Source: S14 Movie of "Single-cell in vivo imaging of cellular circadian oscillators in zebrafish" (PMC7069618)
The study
The authors made a zebrafish line, Tg(nr1d1:VNP), in which the promoter of the clock gene nr1d1 drives Venus-NLS-PEST, a short-lived nuclear fluorescent protein. They use it to follow clock gene expression in single cells of live larvae.

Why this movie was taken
It is one of six fish (fish 4) from a cross with Tg(xops:nfsB-mCherry), which labels rod-like cells red, used to compare cell types in the pineal gland. Green is presumably VNP; whether the mCherry channel is included is unsure. The larva was kept in 12 h/12 h light–dark and imaged live from the dorsal side by two-photon microscopy, embedded in agarose under anaesthesia for each session and released between sessions. Seven panels, left to right: 3.5, 4.0, 4.5, 5.0, 5.5, 6.0 and 6.5 dpf (12 h apart, at ZT0 or ZT12). Each panel is an image stack, so successive frames appear to be depth planes, not time. Stacks in this series were computationally aligned, which probably explains slanted edges and black areas. No scale or clock is given.

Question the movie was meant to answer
How does the reporter signal in pineal cells compare across these ages and times of day, and does it differ between rod-like and other cells?

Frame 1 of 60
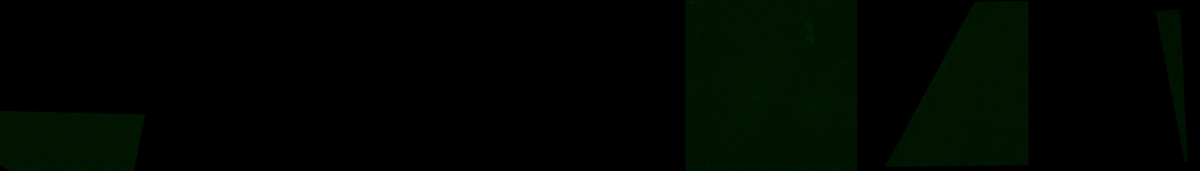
The pineal gland of the larval zebrafish, lying under the skull roof at the dorsal midline, senses light directly and houses its own clock. It contains rod-like and cone-like photoreceptors along with projection neurons, and its photoreceptors make melatonin at night. In each cell, CLOCK and BMAL proteins drive clock genes including nr1d1, whose product (Rev-erbα) feeds back to repress bmal1. In other work on zebrafish, nr1d1 transcript is highest around dawn. Because PEST shortens Venus's life and the NLS holds it in the nucleus, the brightness of each nucleus should follow recent nr1d1 promoter activity, with some lag for protein maturation and decay. The same larva sampled every 12 h under light–dark catches opposite clock phases while the gland matures, and the rod marker should allow cell types to be compared.

At this end of the stack no reporter-positive nuclei can be made out at any age. The 5.5 dpf session shows only weak diffuse signal with a faint patch, probably background or out-of-focus tissue, while the 3.5, 6.0 and 6.5 dpf sessions show even, dim background where aligned data exist. The plane therefore probably lies outside the labelled pineal cells; the black areas likely lack data, so neither they nor the differences between panels reveal the clock's state yet.

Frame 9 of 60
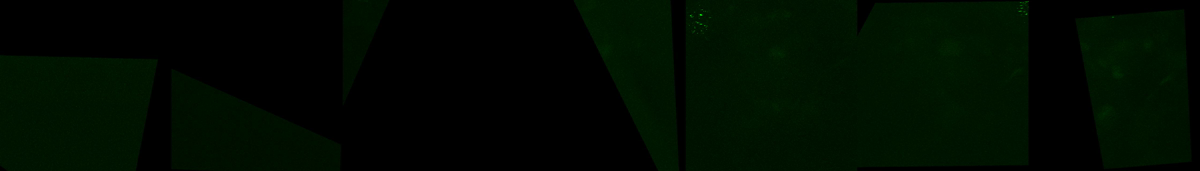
The planes now pass through tissue that is probably skin or skull covering over the pineal, and the pineal cells themselves are still not identifiable. At 5.5 dpf, a cluster of bright, sharp grains appears and persists through successive planes; a similar cluster enters at 6.0 dpf. The grains look too small and crowded to be one nucleus per cell, so they are more likely autofluorescent or reflective granules in a pigment cell than VNP, which should fill whole nuclei.

Faint, blurred patches also emerge at 5.5 and 6.0 dpf, and more clearly at 6.5 dpf. They could be weakly reporting nuclei of superficial cells, since peripheral zebrafish tissues carry their own clocks, or out-of-focus signal or autofluorescence. Because they appear in sessions 12 h apart, and the aligned stacks may cut different depths, they say nothing yet about clock phase. The 3.5–5.0 dpf sessions remain almost featureless where data exist, and no rod marker is evident.

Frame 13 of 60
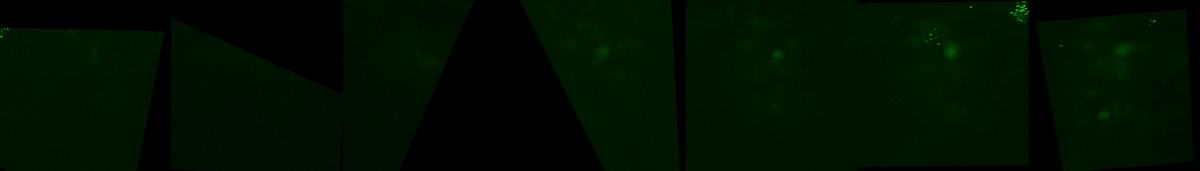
The optical sections are probably reaching the first nr1d1-reporting nuclei at the top of the pineal. At 5.0, 5.5, 6.0 and 6.5 dpf, a compact, rounded signal sharpens steadily from plane to plane at nearly the same place in each aligned stack, with fainter patches around it. This brightening is focus moving into cells, not promoter induction. Its return across sessions suggests the same cell or small group, though a fixed autofluorescent structure is not excluded. It also makes out-of-focus labelled nuclei the likelier explanation for some of the earlier blurred patches.

At 3.5 and 4.5 dpf, signal near the place of this recurring cell is only faint, which could reflect weaker expression, fewer mature cells or a different depth; at 4.0 dpf it lies near the missing-data edge. Clock phase therefore cannot be read yet. A second compact signal, toward the other end of the gland, is distinct only at 6.5 dpf.

The 5.5 dpf granules fade with depth while another cluster appears at 6.0 dpf, consistent with overlying pigment cells. No rod marker is evident.

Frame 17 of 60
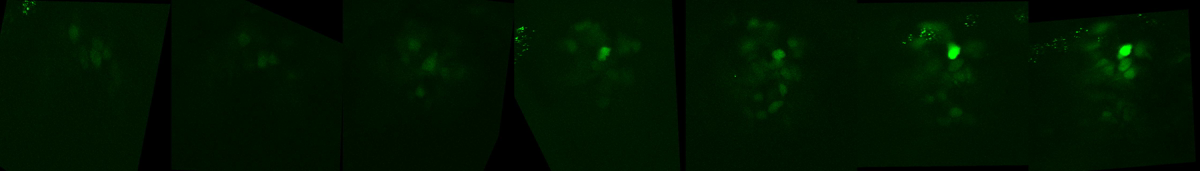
The stacks now enter the pineal itself, where many separate cells report nr1d1 promoter activity. Smooth, nucleus-sized VNP signals resolve at every age, making a fixed autofluorescent structure unlikely. At 5.5 dpf they form a loose ring around a dim centre, probably part of the photoreceptor layer around the pineal lumen.

Neighbouring cells differ strongly: one cell at 6.0 and 6.5 dpf far outshines those beside it, and a similarly placed, dimmer cell recurs at 5.0 and 5.5 dpf, probably the same one. Unequal promoter drive, cell type or maturation could explain this.

The 3.5 and 4.0 dpf nuclei are few and faint, with 4.5 dpf slightly brighter. Later sessions are brighter without obvious 12 h alternation, so maturation may add to any daily rhythm, although depth could still bias the comparison.

Granules also appear at the edge of the 5.0 dpf stack, fitting overlying pigment cells. Without visible mCherry, the bright cell cannot be called rod-like.

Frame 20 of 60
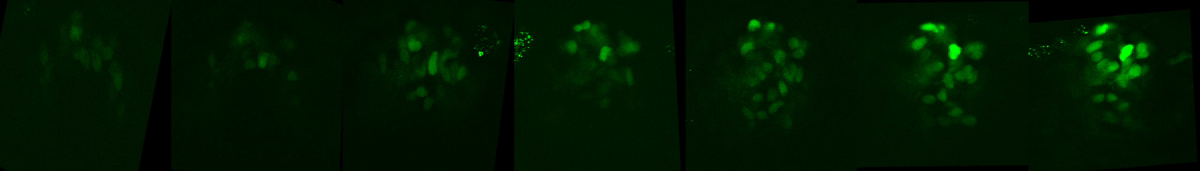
The pineal's nr1d1 reporter is active across a population of closely packed cells, and deeper planes add more of them to each session. From 4.5 dpf on, many distinct oval VNP nuclei come into focus. At 5.5–6.5 dpf they surround dimmer regions, supporting the photoreceptor-around-lumen reading. The gradual brightening is again focus, not induction.

The outstanding cell stays brightest at 6.0 and 6.5 dpf, and a second strong cell appears at one end of the gland; similarly placed cells recur at 5.0 and 5.5 dpf. This suggests lasting differences in promoter output between cells. At 6.5 dpf, faint strands extend from the cluster, possibly some Venus in the cytoplasm of cell processes.

Signal does not climb evenly with age: 4.0 dpf is no brighter than 3.5, and 4.5 dpf shows more nuclei than 5.0. A daily rhythm on top of maturation could produce this, but so could depth mismatch. Without visible mCherry, rod-like cells remain unidentified.

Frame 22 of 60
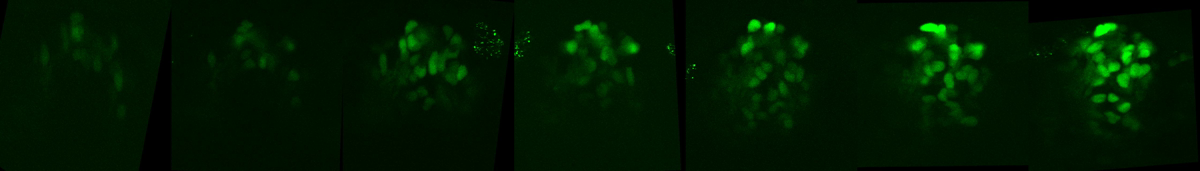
The strongest nr1d1 reporter output is confined to a few cells, while most of the gland reports at more moderate levels. At 6.0 and 6.5 dpf the outstanding nucleus dims as focus leaves it and a neighbour appears directly against it. Meanwhile the signal at one end of the gland intensifies and broadens, at 6.5 dpf into what looks like two touching nuclei. These exchanges reflect depth, not promoter switching, and correct the earlier suggestion of single bright cells: close neighbours contribute. The brightest signals may be saturated, so their relative outputs cannot be ranked.

More moderate VNP nuclei resolve around the dim centre at 6.5 dpf, and 5.0 dpf gains cells too, so its apparent deficit against 4.5 dpf was partly depth. At 3.5 and 4.0 dpf the nuclei form a sparse, faint arc even this deep, favouring weaker early expression or immaturity. Any 12 h rhythm remains tentative, and rod-like cells remain unidentified.

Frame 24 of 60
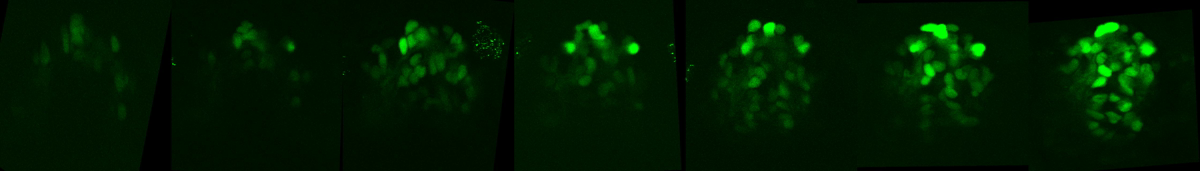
A small set of pineal cells keeps high nr1d1 reporter output from session to session, and these cells occupy recurring positions. Two strong VNP nuclei come into focus on opposite sides of the gland at 5.0 dpf, with counterparts at 5.5, 6.0 and 6.5 dpf. Candidates for the same pair are present earlier: at 4.5 dpf one is already strong at the edge of the end group while its opposite partner is barely in focus, and at 4.0 dpf both are still dim. Recurrence in the same arrangement suggests stable cell identities, though rod-like identity still cannot be tested.

These flanking nuclei stand out most from their neighbours at 5.0 and 6.0 dpf and less at 5.5 dpf, whereas most other nuclei are dimmer at 5.0 than at 4.5 dpf. Cell groups may therefore differ in the phase or amplitude of their daily rhythm, but depth mismatch and saturation could mimic this.

At 6.5 dpf, one nucleus beside the dim centre sharpens as its neighbour fades, again a depth effect. Several nuclei show darker interiors, possibly nucleoli or dense chromatin excluding Venus.

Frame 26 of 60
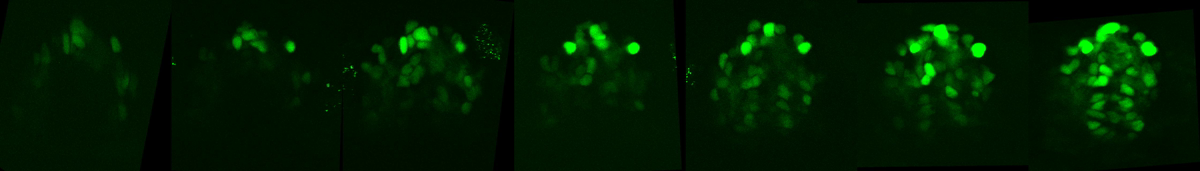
Neighbouring pineal cells appear to be arranged as an epithelium facing a narrow lumen. At 6.5 dpf, deeper focus resolves elongated VNP nuclei stacked in two rows on either side of a dim midline gap, many with their long axes pointing toward it. Paired rows at 5.5 and 6.0 dpf are fainter. This arrangement would suit photoreceptors extending their apical ends into the lumen, though no membranes or rod marker are visible.

Both flanking strong cells sharpen at 6.5 dpf, and a similarly placed pair now stands out at 4.0 and 4.5 dpf, one member lying against the end group and the other apart from it. The dim 4.0 dpf counterparts were therefore partly out of focus, and strong output in these two cells precedes the gland-wide rise.

Moderate nuclei remain more extensive at 4.5, 5.5 and 6.5 than at 4.0, 5.0 and 6.0 dpf respectively. This strengthens a possible daily rhythm superimposed on maturation, although depth mismatch still matters and the ZT labels are missing.

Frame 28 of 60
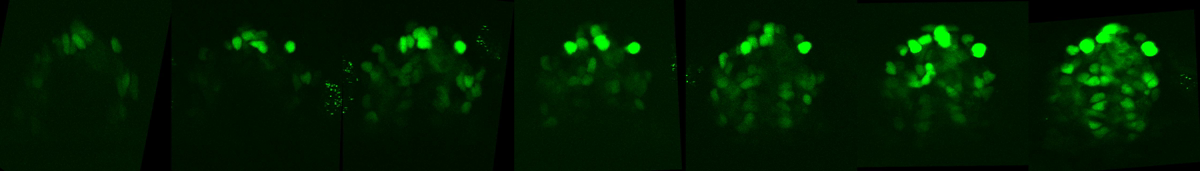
The strongest nr1d1 reporter cells form a group along one end and the adjoining flanks of the gland, and the two flanks appear to mature together. A pair of strong VNP nuclei, one on each flank, recurs from 4.0 to 6.5 dpf, and dim, elongated nuclei occupy the same places at 3.5 dpf. At 4.0 and 4.5 dpf one member is somewhat brighter than the other, but both already rank among the strongest cells. In these younger sessions the dimmer member lies closer to the end group.

With depth at 6.5 dpf, one nucleus of the bright end group wanes as another fills out beside it, and a blurred lateral signal resolves into two nuclei pressed together. Close packing explains that pair without division.

The 6.5 dpf centre behind the end group carries a diffuse, mesh-like signal with few distinct nuclei, and a much fainter haze lies in the same place at 3.5 and 4.5 dpf. The dim region there is therefore not simply an empty lumen, as I suggested; it may hold photoreceptor processes containing a little cytoplasmic Venus, or autofluorescent outer segments. The midline gap between the nuclear rows remains dark.

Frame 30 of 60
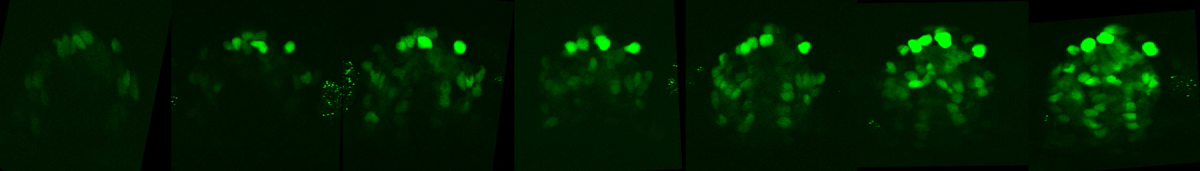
The nr1d1 reporter seems to follow two patterns: a few end and flank cells stay strong from session to session, while most other cells vary more. The end group and both flanking cells outshine their 3.5 dpf counterparts at 4.0 dpf, the flanking pair by roughly two- to threefold, yet VNP nuclei along the sides remain about as faint. These side nuclei are plainer at 4.5, dimmer at 5.0 and plainer again at 5.5 dpf, and the difference has now held through several planes. This favours a daily rhythm in them, with early maturation dominating in the strong cells, although depth and saturation still limit the comparison.

At 6.5 dpf, the diffuse central signal resolves into bands running inward from the strong end cells toward a transverse row of nuclei; a similar, slightly weaker version appears at 6.0 dpf. The haze there is several times stronger at 6.0 and 6.5 than at 3.5 dpf and dips at 5.5 dpf. Fixed autofluorescence would not do this, so Venus in cell bodies or processes is more likely, although growing outer segments could add some of the rise. The outermost end nucleus fades only as focus leaves it.

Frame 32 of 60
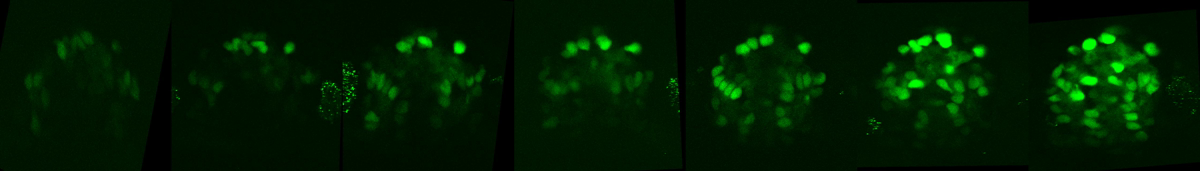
Strong nr1d1 reporter output is not restricted to the end and flank cells, as I suggested earlier; by 6.0 and 6.5 dpf some interior cells share it. At 6.5 dpf, one VNP nucleus sharpens where the inward bands meet, another appears to one side, and one member of a touching pair in the transverse row fills out as its partner fades. A similarly placed central nucleus emerges at 6.0 dpf. These changes come from focus, while the flanking cell dims as focus leaves it.

No equally strong central nuclei appear at 3.5–5.5 dpf in these planes, so these cells may raise output later than the end group, unless they lie deeper in those stacks.

The bands could therefore include processes of this central cell, and a short stub on the lateral nucleus supports some Venus outside nuclei. At 5.5 dpf, elongated nuclei line up side by side along one flank, fitting an epithelium, and remain plainer than at 5.0 dpf. Rod-like identity is still untestable.

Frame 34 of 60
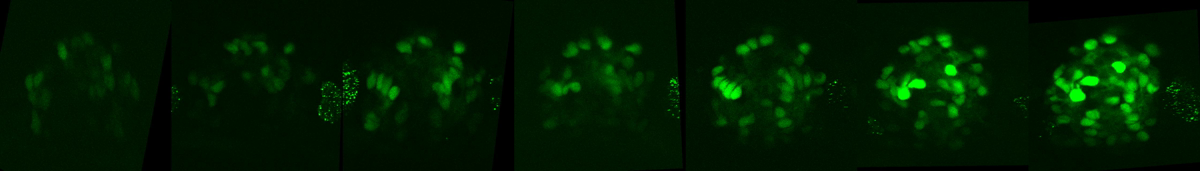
A deeper set of pineal cells now carries the strongest nr1d1 reporter output in the two oldest sessions. At 6.0 and 6.5 dpf, three interior VNP nuclei form the same arrangement, one central and an elongated and a rounded one side by side toward one flank, so these are probably the same cells 12 h apart. They brighten as the end group fades, an exchange of focus. Their signal looks saturated, so a daily change between these sessions could be hidden.

At 6.0 dpf the broad end nucleus resolves into two touching nuclei, as suspected at 6.5 dpf. The elongated interior nucleus tapers toward its neighbour, probably squeezed by close packing.

At 4.0 dpf, a faint cluster of interior nuclei emerges on the opposite side, and its counterpart at 4.5 dpf is plainer. Some interior cells therefore report weakly early on, favouring a later rise over absence. No match for the bright central nucleus is evident before 6.0 dpf, though depth could still differ.

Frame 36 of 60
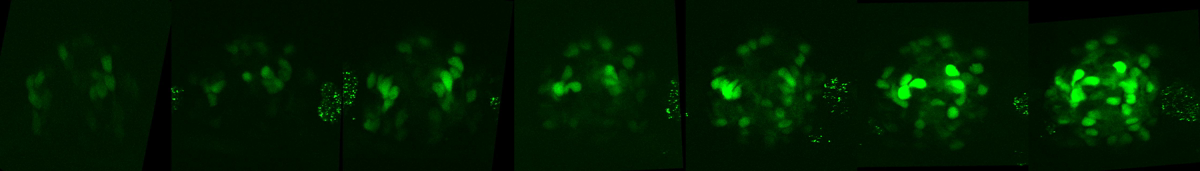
The interior cells that report most strongly at 6.0 and 6.5 dpf may already be present in younger sessions, with weaker nr1d1 promoter output. A converging, Y-like group lies toward the same flank at 5.0 dpf, with dimmer candidates at 4.0 and 4.5 dpf. Across the gland, a second interior group comes into focus at 4.0, 4.5, 5.0, 6.0 and 6.5 dpf as the end group fades with depth. My earlier impression that strong interior cells lacked young counterparts was therefore partly a depth effect. Rising output in existing cells now seems likelier than late appearance, though individual matches are uncertain.

At 6.5 dpf, a pear-shaped signal fills out beside the elongated nucleus, drawing into a narrow tail between its neighbours. The tail ends where a short stub appeared on the lateral nucleus a few planes above, so the stub may belong to this cell. A nucleus squeezed by packing hardly explains so thin a tail; it is probably a cell process containing some Venus, perhaps a photoreceptor's or projection neuron's.

The second group is plainer at 4.5 than at 4.0 or 5.0 dpf, compatible with a daily rhythm, but the first is already stronger at 5.0 dpf, so the two do not vary alike here. Rod-like identity remains untestable.

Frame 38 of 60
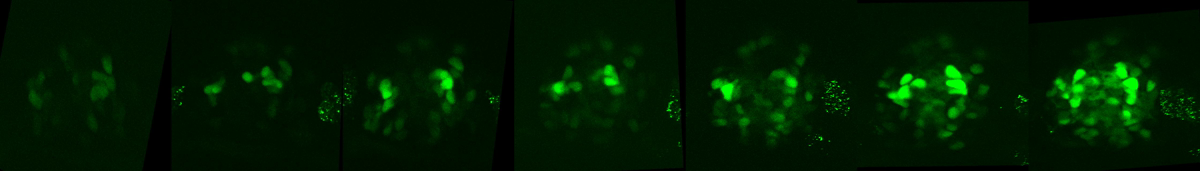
The nr1d1 reporter's strongest output at this depth comes from two groups of pineal cells on opposite sides of the interior, while the end cells fade out of focus. The second group fills in at 4.0, 4.5, 5.0 and 6.0 dpf. At 6.5 dpf it becomes a column of tightly packed VNP nuclei, and the broad signal below the tailed cell separates into two, so it held more than one nucleus. None of this requires division or promoter switching.

The second group is catching up at 5.0 dpf, so its lead at 4.5 dpf was partly depth, while the first group is at least as strong at 5.0 as at 4.5. Surrounding nuclei still dim at 5.0 and return at 5.5 dpf, when the second group is no stronger than at 5.0 and weaker than at 6.0. Cell groups may therefore differ in daily phase or amplitude, though depth and saturation remain concerns.

The tail at 6.5 dpf persists through these planes, supporting a real process. Rod-like identity remains untestable.

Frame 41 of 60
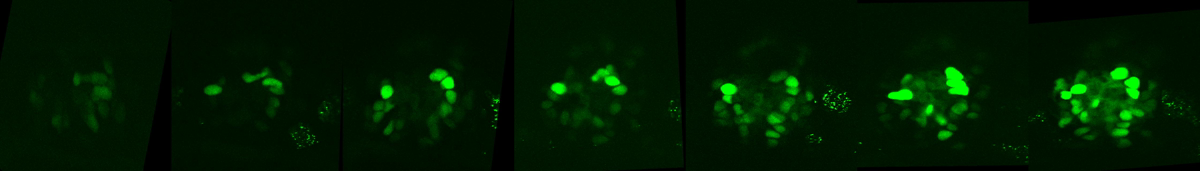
The strongest nr1d1 reporter output on one side of the pineal now narrows to what looks like one cell, facing a short arc of strong cells across the gland. This layout recurs from 4.0 to 6.5 dpf, with only a dim version at 3.5, so the same cells were probably re-imaged and reached high output early. At 6.5 dpf the single cell resolves into an oval VNP nucleus touching a rounder one; the elongated, pointed signal at 6.0 may be the same pair unresolved.

Within each session, these cells stand out more from surrounding nuclei at 4.0, 5.0 and 6.0 than at 4.5, 5.5 and 6.5 dpf. This comparison depends less on overall brightness, supporting different daily phase or amplitude between cell groups, though saturation may flatten the strong cells' rhythm.

At 6.5 dpf the tailed cell fades with depth, while a small nucleus sharpens near the dim centre. A narrow bridge joins two nuclei of the arc at 4.0 dpf, and a similar link lies in nearly the same place at 3.5 dpf. A shape that recurs 12 h apart is more likely a lasting process, or one long nucleus between others, than the last stage of a division.

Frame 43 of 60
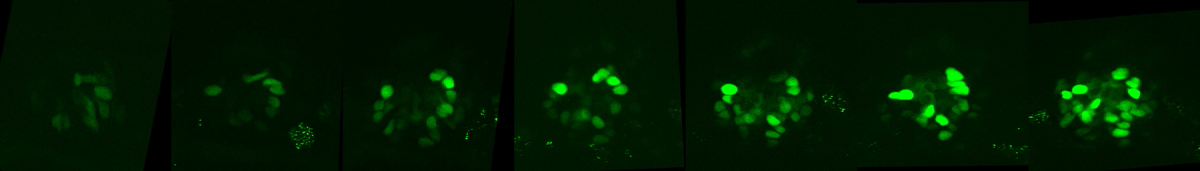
A deeper set of inner pineal cells now shows substantial nr1d1 reporter output, while part of the strong arc across the gland fades out of focus. At 6.5 dpf, the small VNP nucleus beside the dim centre becomes intense and spindle-shaped, with its long axis pointing inward, and a similarly placed nucleus sharpens at 6.0 dpf. This orientation fits a cell in an epithelium facing a lumen. A second nucleus fills in farther toward the other end of the gland at both ages, with possible counterparts at 4.5, 5.0 and 5.5 dpf.

The strong pair persists at 6.5 dpf, and a slight constriction at 6.0 supports two touching nuclei there too. Faint signal around dark, rounded central spaces may be Venus in processes surrounding poorly reporting cells or lumen.

Because inner cells now approach the strong cells at 6.0 dpf, and others emerge at 5.0, the earlier within-session contrast was more depth-dependent than I suggested. Different daily phases between groups therefore remain unproven.

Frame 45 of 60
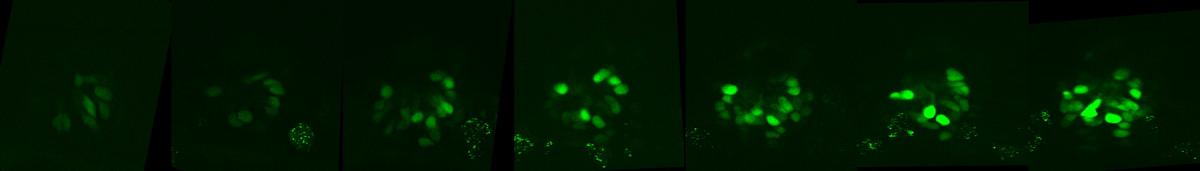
A deeper pair of inner pineal cells now carries the strongest nr1d1 reporter output at 6.0 and 6.5 dpf, while the flank cells fade out of focus. At 6.5 dpf, one VNP nucleus fills out into a saturated oval. Across a gap, the inward-pointing spindle merges with a broadening signal at its outer end into a wedge, probably two or more overlapping nuclei, although Venus in a cell body could contribute.

Similarly placed inner nuclei brighten at 4.5 and 5.0 dpf, and two faint ones sharpen at 4.0 dpf. If these are the same cells, their output rises strongly with age, but individual matches remain uncertain. Elongated nuclei at 3.5 dpf are at least as plain as the 4.0 dpf inner pair, so the rise is not simply steady; daily rhythm or depth could explain this.

Granule clusters keep appearing beside the gland even this deep, so pigment cells probably flank it as well as overlie it, correcting my earlier reading.

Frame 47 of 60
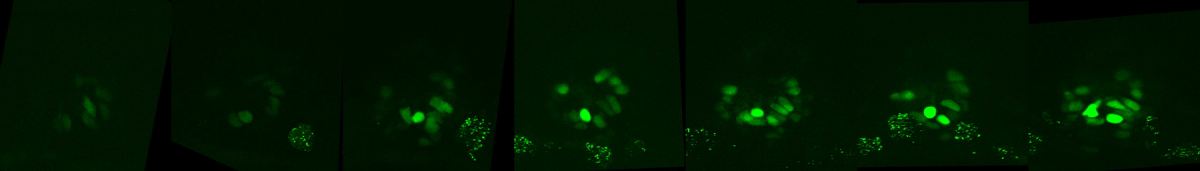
One deep inner pineal cell probably keeps high nr1d1 promoter output from 4.5 dpf onward. As flank cells lose focus in every session, a compact VNP nucleus at a similar place stands out at 4.5, 5.0, 5.5 and 6.0 dpf, matching the broad base of the 6.5 dpf wedge. At 4.0 dpf the likely counterpart is one of two touching, dim nuclei, in an arrangement resembling the bright nucleus and dimmer neighbour at 4.5. This strengthens the case for a strong rise within an existing cell, most marked between 4.0 and 4.5 dpf. Maturation, a dawn–dusk difference or both could cause it; saturation may hide later rhythm.

At 6.5 dpf, the wedge's inward tip fades while its base stays intense, supporting overlapping nuclei at different depths. Across the gap, slender nuclei resolve side by side, again fitting an epithelium. The inner partner there remains strong at 6.5, but its 5.0 and 6.0 dpf counterparts fade with depth, so they cannot be ranked. Rod-like identity remains untestable.

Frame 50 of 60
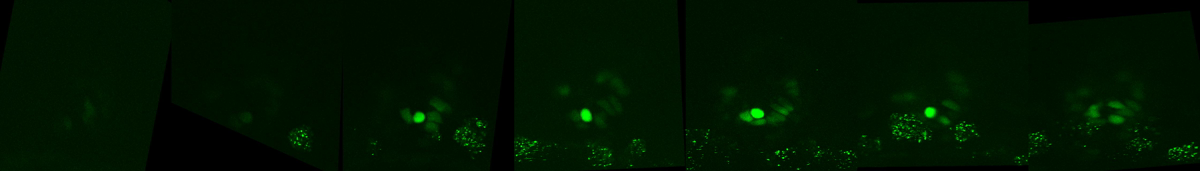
The pineal's deepest nr1d1 output now comes mostly from one inner cell, whose compact VNP nucleus stays intense from 4.5 to 6.0 dpf while most neighbours lose focus. At 4.0 dpf the inner of the two touching nuclei outlasts its partner. This matches the bright nucleus and dimmer neighbour at 4.5, supporting the link between these sessions and a strong rise within an existing cell.

At 6.5 dpf the wedge and inner partner dim gradually without changing shape, alongside the slender nuclei. Granules sharpen nearby as this happens, so the focal plane is probably passing below the cells rather than the light failing. With saturation lifted, the wedge shows a slight waist, favouring overlapping nuclei.

The 5.5 dpf nucleus instead broadens and brightens, so the same cell peaks at different planes in different sessions. Same-plane comparisons therefore cannot separate daily rhythm from depth; each cell's in-focus, unsaturated peak is needed. Rod-like identity remains untestable.

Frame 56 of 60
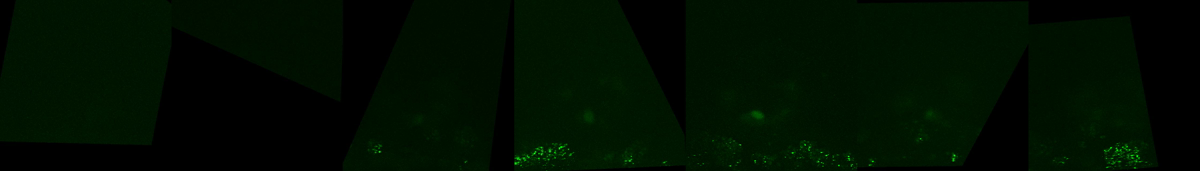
The focal plane is leaving the underside of the pineal's nr1d1-reporting population, so this is the edge of the gland and not a shutdown of the clock. VNP nuclei fade in place in every session, while granules, most clearly at 5.0 and 6.5 dpf, stay sharp beside them. That supports the earlier reading that the light is not failing, and suggests that the pigment cells reach slightly deeper than the reporting cells here.

The inner cell at 5.5 dpf stays intense for a few more planes and is the last clear signal, with dim traces at 5.0 and 6.0 dpf. Greater depth or stronger output could each prolong its visibility, so its persistence does not show a higher clock phase. The 4.0 dpf counterpart had nearly faded before missing data covered its position, and 3.5 dpf faded early too, fitting weak young signal or shallower cells. No rod marker has appeared, so rod-like and other cells remain uncompared.

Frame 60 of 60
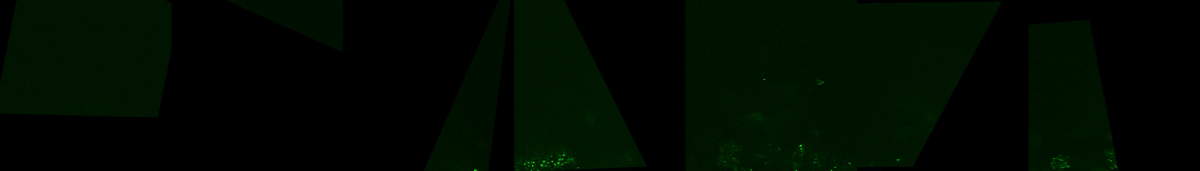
The stacks have now passed below the pineal's nr1d1-reporting cells. The inner 5.5 dpf cell, the last clear VNP nucleus, fades smoothly in place to a trace, as does its dimmer 5.0 dpf counterpart. Loss of focus explains this better than promoter shutdown, because granules beside the gland stay sharp at 5.0, 5.5 and 6.5 dpf, and one 6.5 dpf cluster becomes plainer. The larger 6.5 dpf cluster and the 4.5 dpf one are cut off by missing data, so their loss says nothing about how deep those pigment cells reach. Tiny sharp specks appear below the gland at 5.5 dpf; they are too small for nuclei and are probably autofluorescent or reflective material.

The stacks now span the reporting gland at every age, so nuclei can be compared at their own brightest planes. Output is weak at 3.5 dpf. Nuclei of middle rank roughly triple from 4.0 to 4.5 dpf, fall by about 40% at 5.0 and recover at 5.5 dpf, while the brightest cells rise to saturation without a dip. A simple mismatch of planes cannot explain that dip, so a daily rhythm in many cells, on top of maturation, is now the likelier reading. No rod marker ever appeared, so the rod-like comparison cannot be made here.

